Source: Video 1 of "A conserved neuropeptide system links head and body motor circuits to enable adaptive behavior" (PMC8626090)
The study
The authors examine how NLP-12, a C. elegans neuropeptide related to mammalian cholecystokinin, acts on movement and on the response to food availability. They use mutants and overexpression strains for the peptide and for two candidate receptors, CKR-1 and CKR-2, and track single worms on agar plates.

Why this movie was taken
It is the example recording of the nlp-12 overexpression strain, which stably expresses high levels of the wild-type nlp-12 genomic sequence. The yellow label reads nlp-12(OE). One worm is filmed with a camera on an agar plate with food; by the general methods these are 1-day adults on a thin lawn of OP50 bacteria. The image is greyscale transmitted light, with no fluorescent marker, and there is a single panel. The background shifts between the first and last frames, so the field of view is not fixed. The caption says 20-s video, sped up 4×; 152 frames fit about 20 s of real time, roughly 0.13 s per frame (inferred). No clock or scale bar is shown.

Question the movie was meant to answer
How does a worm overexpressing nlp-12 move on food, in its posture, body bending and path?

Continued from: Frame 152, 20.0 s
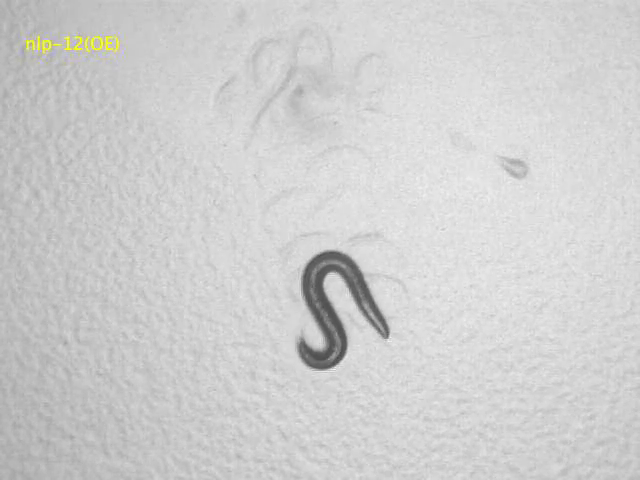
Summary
A crawling worm alternates dorsal and ventral muscle contraction, passing bends from head to tail. From earlier work, stretch-sensitive DVA releases NLP-12 with movement and boosts motor neuron acetylcholine release. Here the overexpressing animal began deeply bent (0.0 s), then made about ten deep bends toward alternating faces. The head repeatedly curled through open agar, met its own trunk (about 0.9, 2.6, 4.8, 6.4, 8.6, 10.5, 12.8, 15.0 and 17.5 s), usually slid past the rear body, and flexed the other way. In the sixth bend it crossed the rear body instead (11.1 s). The ninth bend tightened into a coil (18.0 s), but the head crossed the trunk and alternation resumed by 19.2 s. The tenth opened without contact by 20.0 s. Bends stayed nearly fixed on the agar as the body fed through, so wave relay and propulsion held. The worm netted only about 0.6 body length. Excess NLP-12 probably raises bending gain without abolishing alternation.

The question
On food, this worm crawls forward with exaggerated bends on both faces, its body forming deep S shapes and closed loops. Its path is convoluted, with slow net drift and no evident reversal. The loops at 5.7, 9.3 and 15.5 s show the bending best. The staggered arcs at 15.5 and 20.0 s, against the start at 0.0 s, show the path. The study's wild-type recording on food (Video 9) gives the contrast: a shallow wave, no loops in the frames sampled, and nearly two body lengths of travel in 20 s. A second overexpressing worm (Video 8) also bends deeply, but without closing loops in the frames sampled, so the loops here may be an extreme case. The movie describes this animal clearly but answers for the strain only partly: it is one worm for 20 s. It cannot identify the receptor or neurons, or confirm by itself that excess peptide causes the behaviour, although earlier work reports deeper bends in overexpressing worms on food (PMC4148232).

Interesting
1. Trunk contacts recur every 1.6–2.5 s, about 2.1 s on average, and the rhythm continues across the field shift. The wild-type worm in Video 9 switches head-bend side about every 1.4 s, so excess NLP-12 may lengthen each bend as well as enlarge it, perhaps because a larger bend takes longer. Confidence is moderate for regularity and low for the slowing, with one worm each and inferred timing. Test: compare head-bend frequency and amplitude with wild type and receptor mutants, and image SMD calcium.

2. The head often switches sides after touching the body, yet the sixth bend switched only after crossing it, the ninth continued through contact and the tenth ended without it. Touch may modify an intrinsic rhythm. Confidence is moderate that contact is not essential. Test: disable OLQ, IL1 or touch receptor neurons in this strain and measure curl duration.

3. Arcs lie in two staggered rows, suggesting nearly balanced dorsal and ventral turns, unlike ventrally biased omega turns. Confidence is moderate for balance, but the faces are unidentified. Test: score bends against a vulval marker, with and without SMD or DVA.

